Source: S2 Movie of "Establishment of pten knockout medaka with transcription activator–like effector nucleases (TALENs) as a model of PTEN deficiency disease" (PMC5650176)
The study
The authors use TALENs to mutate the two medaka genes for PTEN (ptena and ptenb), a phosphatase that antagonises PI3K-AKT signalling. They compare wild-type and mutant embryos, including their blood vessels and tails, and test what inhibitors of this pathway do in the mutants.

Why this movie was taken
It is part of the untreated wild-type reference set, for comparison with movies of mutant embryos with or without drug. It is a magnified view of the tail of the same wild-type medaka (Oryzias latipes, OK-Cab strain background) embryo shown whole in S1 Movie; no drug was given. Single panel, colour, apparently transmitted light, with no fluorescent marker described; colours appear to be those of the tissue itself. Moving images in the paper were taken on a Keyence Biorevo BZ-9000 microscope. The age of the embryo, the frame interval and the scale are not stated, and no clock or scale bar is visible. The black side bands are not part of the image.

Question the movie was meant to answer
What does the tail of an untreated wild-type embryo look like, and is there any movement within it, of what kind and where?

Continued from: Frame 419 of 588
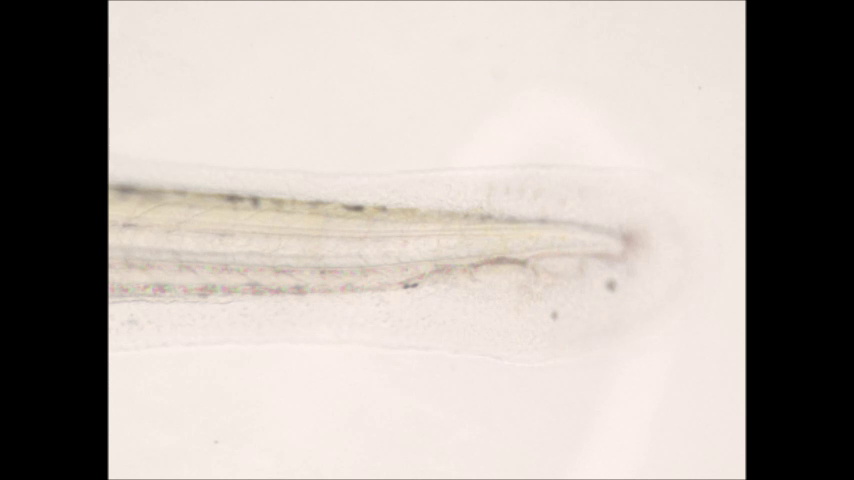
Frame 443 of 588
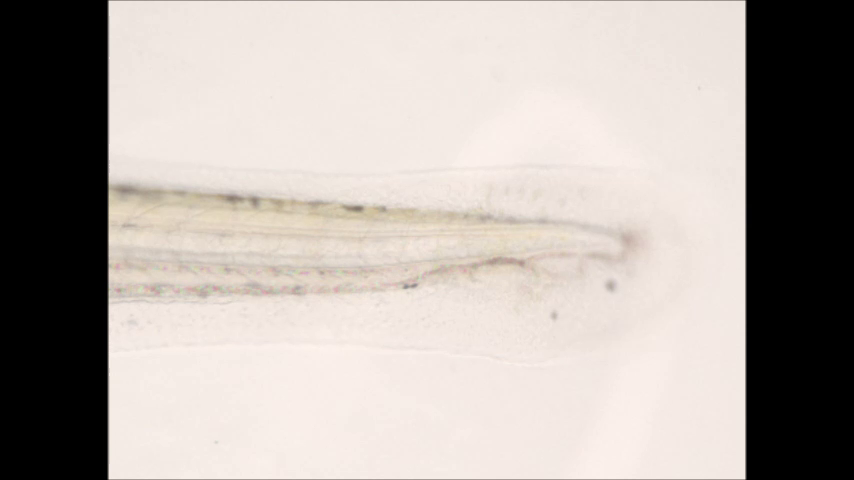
Blood keeps flowing tailward in the artery and trunkward in the vein, with no lasting change in the circulation. The grain steps onward in both vessels at each renewal of a colour component, while muscle boundaries, pigment patches and fin fold hold still.

The vein is still rather sparse in grain just before the paired pigment spots, though a little fuller than in the preceding interval, so cells are beginning to return there. Upstream, cells move from the dark stretch beneath the notochord through the strand toward this part of the vein. Faint fringes in the stretch and near the start of its ventral branch fit slow cells at its far end, but movement along the branch itself cannot be followed, and a tint shift could add the redness.

The dark spot in the artery keeps its place through another grain pattern, strengthening its reading as fixed pigment. Specks continue to descend in two intersegmental vessels. A heartbeat rhythm cannot be read at this sampling.

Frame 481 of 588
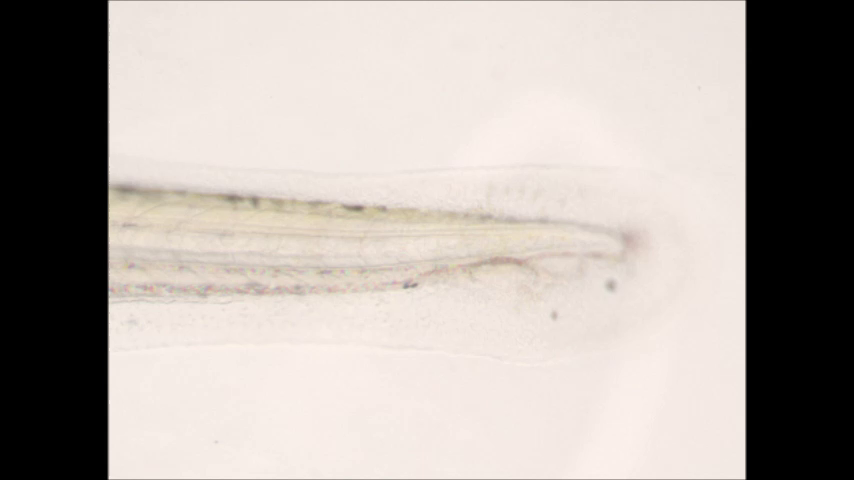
Blood keeps flowing tailward in the artery and trunkward in the vein, and cells are again plentiful in the vein's last stretch before the paired pigment spots. Fringed grain now runs along that stretch, so its sparseness was a temporary drop in cell number rather than a permanently narrow vessel. Because these cells move trunkward, they have come down the strand from the tip. The muscle boundaries, pigment patches and fin fold hold still.

The strand past the pigment spots looks redder and slightly grainy, and its grain moves toward the vein, as does the slower grain in the dark stretch beneath the notochord. Together they form a continuous venous path from near the tip. The thin line running on toward the tip reddens too, so a tint shift may contribute to the colour, though not to the movement.

Two intersegmental vessels still bring specks ventrally. The exact place where arterial cells enter the venous path is not seen, and pulsing remains unresolved.

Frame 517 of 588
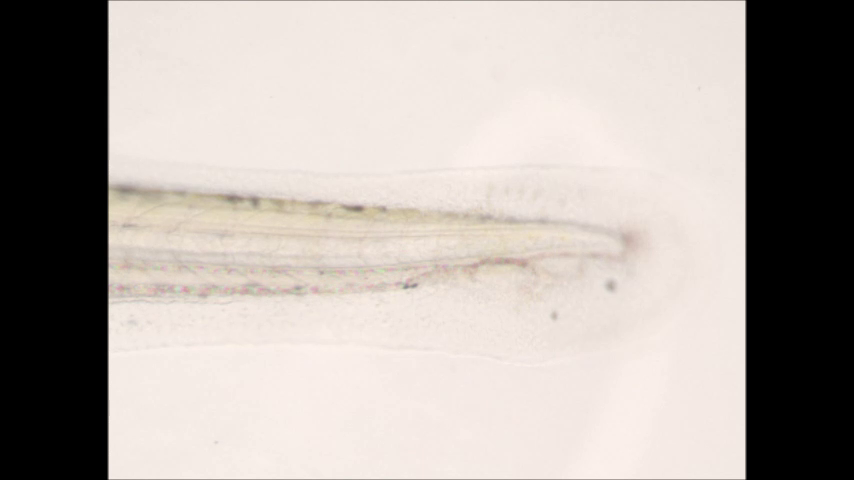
Blood keeps flowing in both axial vessels, and cells are visible in the dark stretch beneath the notochord. Fringed specks break up its smooth outline and shift slowly trunkward, and grain follows the strand down past the paired pigment spots into the vein. The thin line running on toward the tip looks no redder than before, so a tint shift does not explain these specks. Stretch and strand thus act as the most caudal vein. The artery's cells can be followed tailward to about where the strand meets the stretch, but a cell rounding the turn is not seen.

Toward the trunk, the grain in both vessels keeps stepping onward, while the artery's dark spot, the muscle boundaries and the fin fold hold still. A speck climbs the intersegmental vessel nearest the tip, so that vessel still carries blood dorsally. The vein's last stretch carries slightly fainter grain again, which fits uneven cell spacing. Pulsing remains unresolved.

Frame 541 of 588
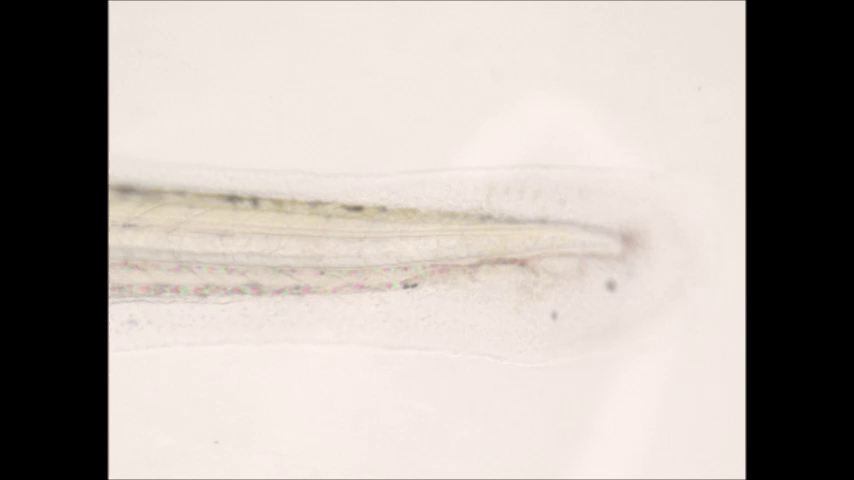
Blood keeps flowing tailward in the artery and trunkward in the vein, and the vein's last stretch is now well filled. Cells appear right beside the paired pigment spots, with stronger grain there than at any earlier moment, so a denser group is arriving from the tip. The artery's dark spot, the muscle boundaries, pigment patches and fin fold hold still.

Arterial specks are separated by clear gaps up to the dark stretch beneath the notochord, whereas the vein's form a nearly continuous band toward the trunk. The artery's cells move roughly one and a half to two times as fast as the vein's, so cells crowd together on their return. Inflow from the intersegmental vessels probably adds to the crowding.

The stretch keeps a few reddish specks, while the strand below it looks smoother and less red, yet grain still moves through both toward the vein. Their look is therefore a poor measure of perfusion. Pulsing remains unresolved.

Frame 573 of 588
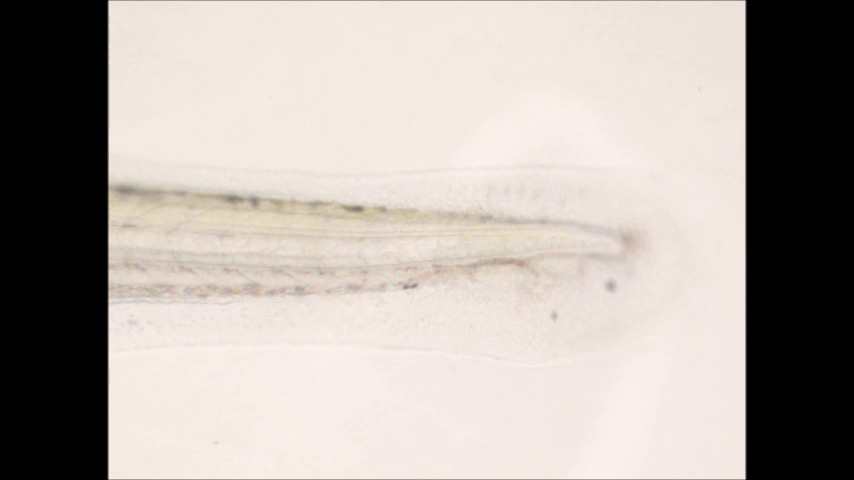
Blood keeps flowing tailward in the caudal artery and trunkward in the vein to near the end of the movie, with no lasting change in the circulation. Muscle boundaries, pigment patches and fin fold hold still apart from a very slight drift, so this wild-type tail shows blood movement without a visible muscle twitch.

The vein remains a nearly continuous, crowded band, while arterial specks stay more separate. Slower venous flow accounts for at least part of this, and inflow along the way probably adds to it: returning cells creep in the dark stretch, move faster in the strand and run fastest toward the trunk. The fixed pigment beside the vein adds to its apparent density.

The dark stretch beneath the notochord is mostly a smooth brownish outline again, and the strand to the paired pigment spots looks continuous and reddish-brown; grain still moves through both toward the vein. The artery must hand blood to this venous path near the tip, but no cell is seen crossing, and pulsing is unresolved.

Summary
In this wild-type medaka tail, blood flows tailward in the caudal artery, just beneath the notochord, and trunkward in the caudal vein below it. The heart, out of view here, beats in the whole-embryo movie. The camera renews one colour component about every eight frames, so the coloured fringes are successive positions of moving cells. Cells and clumps can be followed this way: one clump in the vein travelled steadily trunkward from about frame 78 to frame 346. Arterial cells move roughly one and a half to two times as fast as venous ones.

Near the tip, the dark stretch beneath the notochord and the strand past the paired pigment spots both carry cells slowly trunkward, so they are the most caudal vein. Specks also move in intersegmental vessels: down in two of them and up in a third nearer the tip. The vein's last stretch was sparse around frame 419 and well filled at frame 541. There was no lasting change. The frame interval is unknown, so times are frame numbers only.

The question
The movie largely answers it. This untreated tail has a straight, tapering notochord, segmented muscle, dorsal pigment and a smooth, transparent fin fold (frames 121 and 273). The movement within it is blood flow, in the artery, the vein, the strand and dark stretch, several intersegmental vessels and, more faintly, the dorsal edge. No flow was seen in the fin fold. No muscle twitch was seen; the tail only drifts very slightly.

Flow direction and relative speed are clear. Absolute speed and pulsing are not, because the timing and scale are unknown and the sampling is coarse. The turn from artery to vein is not directly seen. With one embryo and no mutant here, the movie cannot show what PTEN loss changes. Intersegmental flow is a useful baseline, since zebrafish lacking Pten form too many branches of these vessels (PMC4854392).

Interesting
1. The main blood loop seems to turn back before the notochord's tip. Arterial cells can be followed to about where the strand meets the dark stretch, while beyond it the stretch carries cells trunkward and the thin reddish line to the tip shows no consistent flow. Perhaps the most caudal vessels are still forming. I am moderately confident. High-speed imaging of labelled red cells with an endothelial reporter would show the turn.

2. Returning blood speeds up toward the trunk: slowest in the dark stretch, about three times faster in the vein nearer the trunk. Inflow from intersegmental vessels could explain this, and a clump seen sinking through one of them to the vein between frames 103 and 200 supports it. A narrowing vein would do the same. I am fairly sure of the speeds but not of the cause; measuring vessel diameters and cell flux would decide.

3. A thin branch curves ventrally from the dark stretch toward a faint brownish area in the fin fold (frames 121, 273 and 573), and dark specks in it change over time. It may be a slow tributary from the future caudal-fin base, or pigment cells. In a related Oryzias species the first caudal-fin cartilages appear only after the notochord begins to bend (PMC8077867), so this straight tail may precede them. This is a guess; microangiography and fin-mesenchyme markers would test it.

